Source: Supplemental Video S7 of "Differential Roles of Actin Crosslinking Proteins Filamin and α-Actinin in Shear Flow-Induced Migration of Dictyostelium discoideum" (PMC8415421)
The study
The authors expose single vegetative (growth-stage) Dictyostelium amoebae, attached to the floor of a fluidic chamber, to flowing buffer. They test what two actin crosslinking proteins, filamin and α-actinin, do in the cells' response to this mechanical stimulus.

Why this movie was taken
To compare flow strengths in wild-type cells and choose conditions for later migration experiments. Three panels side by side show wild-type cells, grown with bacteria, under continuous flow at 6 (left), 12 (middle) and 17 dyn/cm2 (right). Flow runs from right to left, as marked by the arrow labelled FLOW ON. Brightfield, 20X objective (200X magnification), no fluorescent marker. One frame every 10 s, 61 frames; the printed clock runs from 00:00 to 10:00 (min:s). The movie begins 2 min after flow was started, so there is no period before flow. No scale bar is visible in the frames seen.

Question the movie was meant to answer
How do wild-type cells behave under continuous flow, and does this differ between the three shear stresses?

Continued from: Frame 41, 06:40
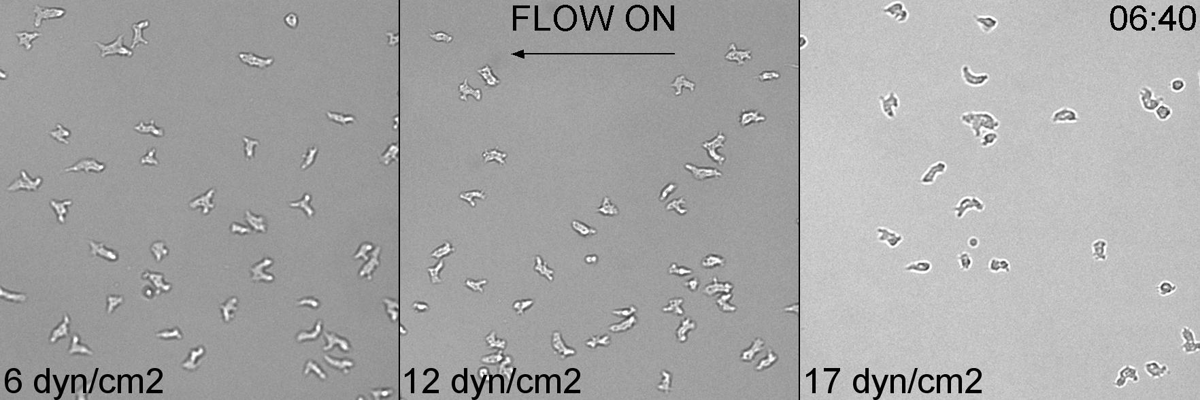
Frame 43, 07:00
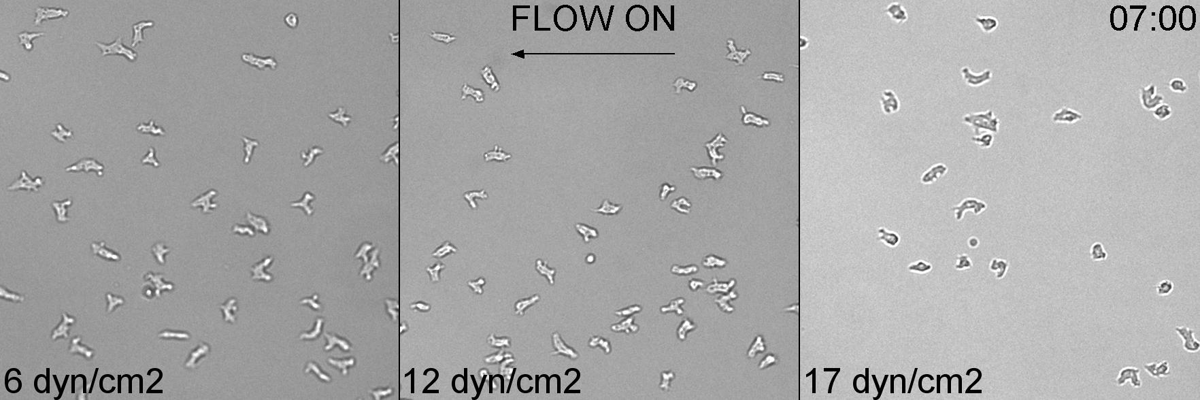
Cells at 12 dyn/cm2 are in different phases of the crawl cycle under the same flow. A rod-like cell lengthens along the flow, its upstream tip gaining about twice what its rear draws in, so actin assembly probably leads there. A long neighbour does the reverse, shortening its downstream end while its front holds, consistent with myosin II contraction. A claw-shaped cell steps upstream by about a sixth of its length with both upstream arms intact.

Upstream polarity is still leaky: two cells that move slightly upstream also keep new arms pointing across the flow. A triangular cell flattens along the flow and trails a thin downstream strand, perhaps a retraction fibre or membrane pulled out by drag. The two-lobed body rounds up in place.

At 6 dyn/cm2, one cell lengthens upstream by about a third with its rear anchored, while another shortens and branches. At 17, a few cells become pointed upstream, but most reshape in place. No interior cell is clearly lost.

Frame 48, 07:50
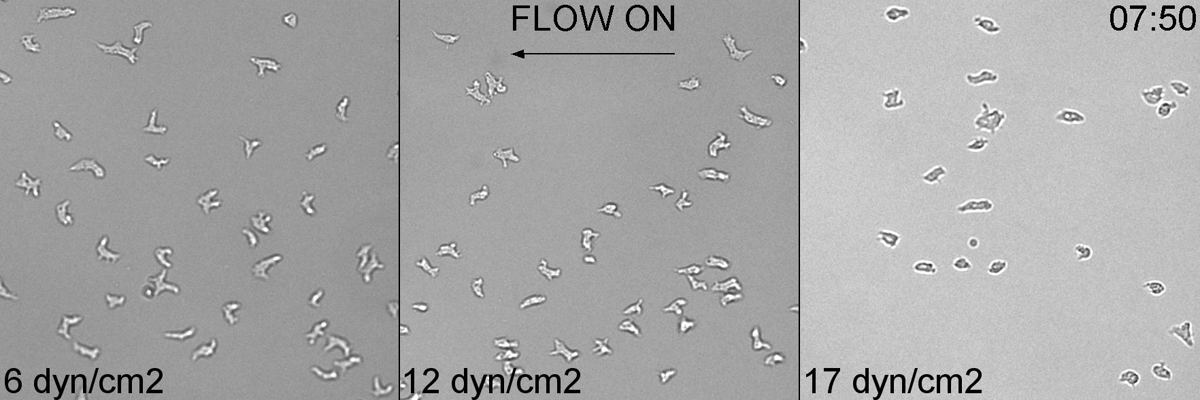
Cells keep crawling upstream at 6 and 12 dyn/cm2, typically by about a twelfth of their length in 50 s and the fastest by about a quarter. At 12, an elongated cell advances steadily with front and rear nearly in step, so actin-led extension and rear retraction, probably by myosin II, are well coupled there. A small neighbour instead goes compact, then sends a thin arm downstream within about 20 s. This could be local actin assembly escaping the bias, perhaps helped by drag. Others grow arms across the flow, one reaching the nearby round body.

At 17 dyn/cm2, responses diverge. The arched cell straightens along the flow and extends upstream by about a quarter of its length with its rear anchored. Two small cells move downstream, one by about a third of its length at a steady pace, the other by more than half, mostly in the last 20 s, while the round body stays fixed. Like the teardrop-shaped cell, which now separates from the large lobed cell, they remain attached. Weaker grip under stronger drag is plausible, but so is downstream crawling. No interior cell is clearly lost.

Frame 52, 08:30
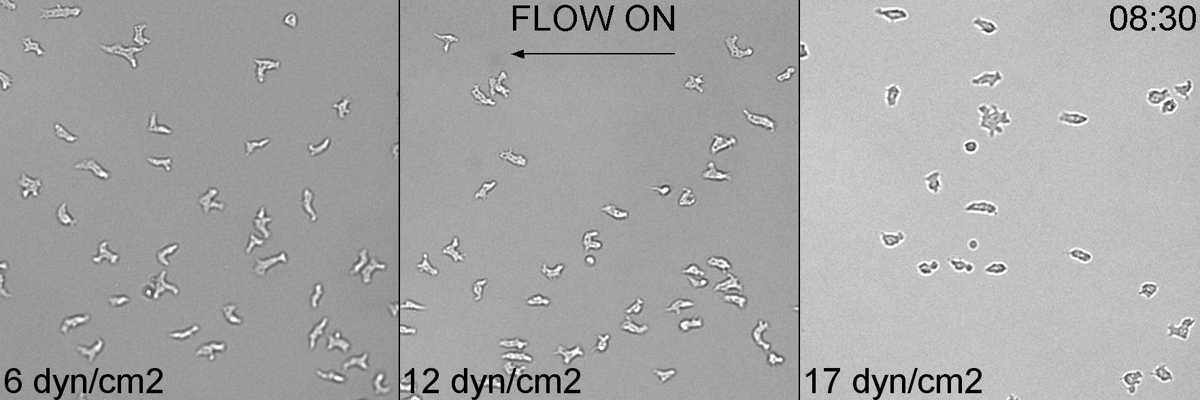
At 17 dyn/cm2, several small cells give up extended shapes without gaining a stable upstream front. The teardrop-shaped cell steadily withdraws its points and rounds up, shifting downstream by about a third of its length; myosin II contraction and reduced adhesion would explain this, but it remains attached. Two small neighbours instead acquire rounded upstream knobs, distinct only in the last 10 s. These could be blebs, driven by cortical pressure, or short actin-filled pseudopods; brightfield cannot tell.

Upstream crawling still works there: a long cell draws in its rear by about a quarter of its length while its front gains less, past a fixed round body. The large lobed cell sprouts short lobes around its edge, with only a slight upstream shift.

At 12 dyn/cm2, a branched cell drops its arms, elongates along the flow and advances by about a quarter of its length. At 6, a Y-shaped cell simplifies similarly, while another lengthens across the flow. No interior cell is clearly lost.

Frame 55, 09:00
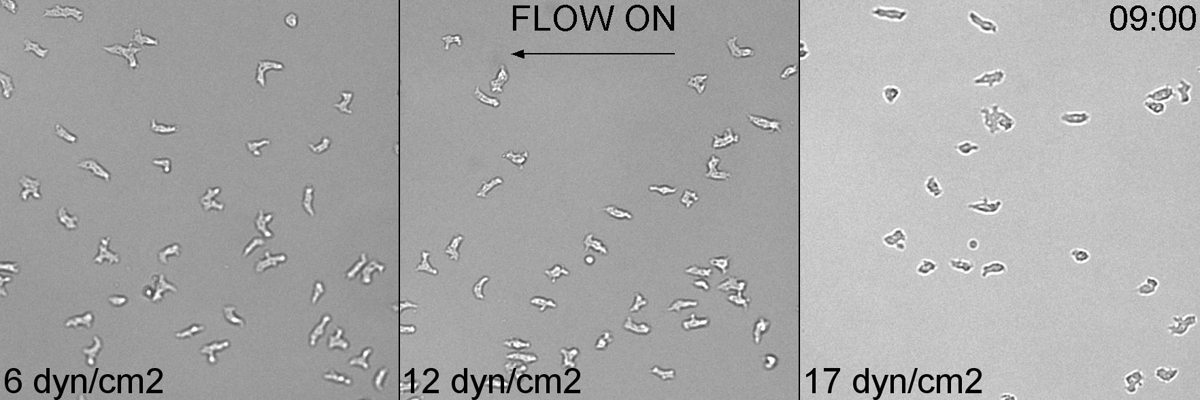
At 17 dyn/cm2 small cells can repolarise rather than progress to detachment. The teardrop-shaped cell, rounded at 08:30, slips downstream by about another third of its width, then grows thin points at both ends, the upstream one becoming longer. Actin assembly has probably restarted, but without a single front. The upstream knobs on its two small neighbours broaden and merge with their bodies within 10 to 20 s, with almost no net advance. A short-lived bleb or a pseudopod widening as cytoplasm enters would both fit.

The bias remains uneven: a third small cell extends a downstream arm that bends across the flow, whereas the large lobed cell shifts its front upstream by about a seventh of its width, its rear following less.

At 12, the cell with a thin downstream arm now extends upstream too, becoming spindle-shaped; another rounds up, cause unclear. At 6, an L-shaped cell withdraws its side arm and lengthens along the flow. No interior cell is clearly lost.

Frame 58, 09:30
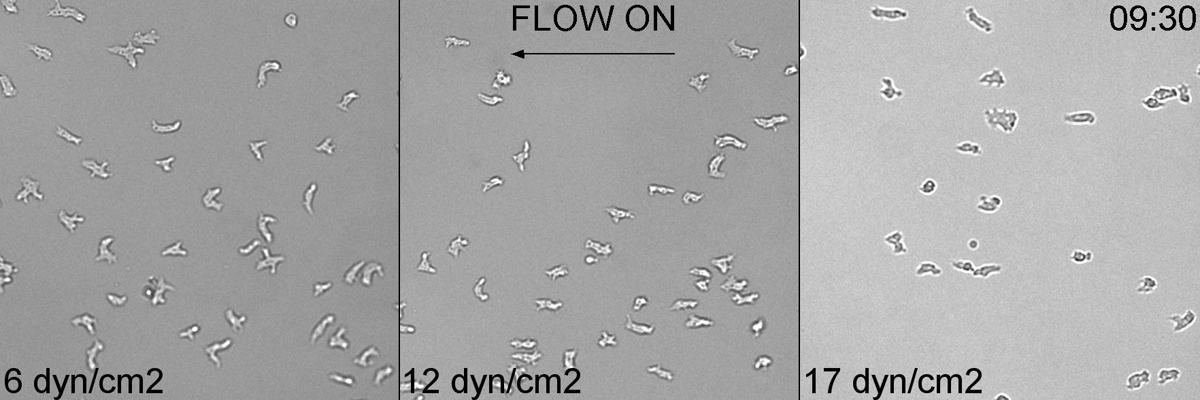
Contraction of downstream ends outweighs new frontal growth at 17 dyn/cm2. A long cell there draws in its rear by about a quarter of its length while its front barely gains, and a spindle-shaped cell shortens into a triangle the same way. Because drag would stretch a rear downstream, myosin II contraction with adhesion release is the likely cause. The large lobed cell moves both edges slightly upstream. The teardrop-shaped cell stops slipping and keeps upstream points, suggesting its grip has recovered. Another small cell instead rounds up and shifts downstream, still attached.

At 12 dyn/cm2, one cell lengthens its upstream tip by about a fifth of its length, with the rear following. Selection still fails elsewhere: a branched cell becomes slender across the flow within 30 s, and an elongated cell sprouts a side arm in the last 10 s. The round body gains a small upstream nub, so it may be a living rounded cell or be touched by its neighbour's arm.

At 6, a cell lying across the flow shortens and turns along it. No interior cell is clearly lost.

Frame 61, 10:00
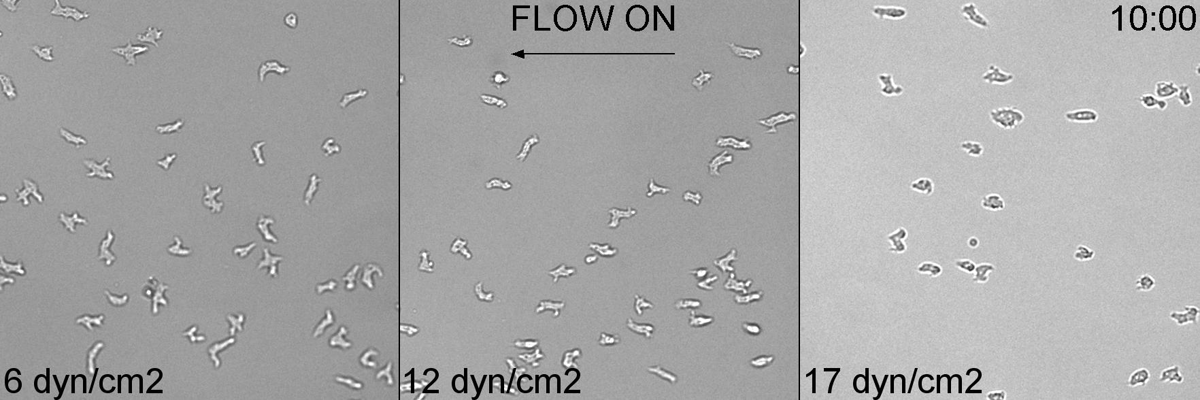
Cells end the movie still choosing among protrusions, with upstream fronts favoured but not fixed. At 12 dyn/cm2, a branched cell lying across the flow withdraws its side arm and tilts its leading end upstream. A smaller neighbour grows a bent upstream arm within 10 s, then straightens along the flow, probably through actin assembly followed by myosin II contraction. Another cell instead lengthens an arm across the flow. A spiky cell steadily rounds up, keeping one small upstream point and its attachment.

At 6 dyn/cm2, a hooked cell extends upstream into an arch and another lengthens along the flow, past a fixed round body. At 17, the large lobed cell smooths its outline and shifts upstream by about a fifth of its width. A small rounded cell slips downstream, then regrows points, while a slender one bunches up.

No interior cell is clearly lost. Upstream crawling thus occurs at all three stresses, but looks less uniform at 17; without pre-flow frames, its strength cannot be compared with unstimulated behaviour.

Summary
Dictyostelium amoebae under flow build competing actin protrusions, keep some and contract the rest, so steering depends on which ones survive. Two minutes into flow (00:00), cells at all three stresses were attached and branched, with arms pointing many ways. At 6 dyn/cm2 they were already edging upstream within the first 40 s, and kept a steady pace of about a ninth of a cell length per minute. At 12 and 17 net drift was near zero at first. By 02:10–02:30 cells there also favoured upstream arms and formed downstream tails; the cells at 12 then moved slightly faster than those at 6, while those at 17 reached only about two thirds of that pace. From 03:00, extension and rear retraction alternated visibly, probably through actin assembly and myosin II contraction. Cells followed throughout gained about one to two lengths at 6 and 12, past fixed round bodies at 6, but mostly less than that at 17. Polarity stayed leaky: forks, side arms and sideways turns persisted to the end. At 17, average upstream movement nearly stopped after 05:00, as several small cells moved downstream, some rounding and then regrowing points. Adhesion nearly always held: one cell was lost at 17 within the first 10 s, and one at 12 near 05:45, when two neighbours contracted at the same moment.

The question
Wild-type cells stay attached, remain active and tend to crawl upstream at every stress, as 00:00, 05:00 and 10:00 show together. Over ten minutes, cells followed throughout gained a median of about 1.7 lengths at 6, 1.5 at 12 and 0.7 at 17. So 6 and 12 behave similarly, though the bias at 12 takes longer to appear. At 17 the response is mixed: the large lobed cell advances throughout, but several small cells retreat, especially from 05:00 to 10:00. So 17 probably approaches the limit of effective upstream crawling without causing mass detachment. This ranking is tentative, because there is one field per stress, few cells at 17 and no pre-flow frames; tagged wild-type cells left unstimulated in a companion movie showed no upstream drift, but they are a separate preparation. Losses in the first two minutes of flow are unseen. Filamin and α-actinin are not tested here.

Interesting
Direction at 17 dyn/cm2 depends on apparent cell size. Larger cells advanced and the smallest third drifted downstream (rank correlation about 0.8 in 19 cells, and still clear without the large lobed cell). The link is weaker at 12 and absent at 6. Area in the first minute already predicted later movement, so size is not simply a result of retreating. Larger cells might have more adhesion per unit drag. Confidence is moderate in the correlation, low in the cause, because area also reflects spreading. Tracking volume and contact area, with interference reflection imaging, would test it.

Downstream movement may be slip followed by repolarisation. The teardrop-shaped cell rounds by 08:30, slips, then regrows points by 09:00. Adhesion may weaken and recover, but active downstream crawling also fits: wild-type cells moved with the flow at about 4 Pa (PMC3919814), while another wild-type strain showed little preference (PMC11592243). Confidence is low. Imaging LimE-GFP and contact area together, or comparing talin mutants, could separate these.

Upstream bias may act on which protrusions survive as well as where they start, since cells often fork and then lose one arm (04:00–04:40). Confidence is moderate that selection occurs, low on its mechanism. Counting births and lifetimes of pseudopods by direction, with flow reversal and myosin II-null cells, would test it.

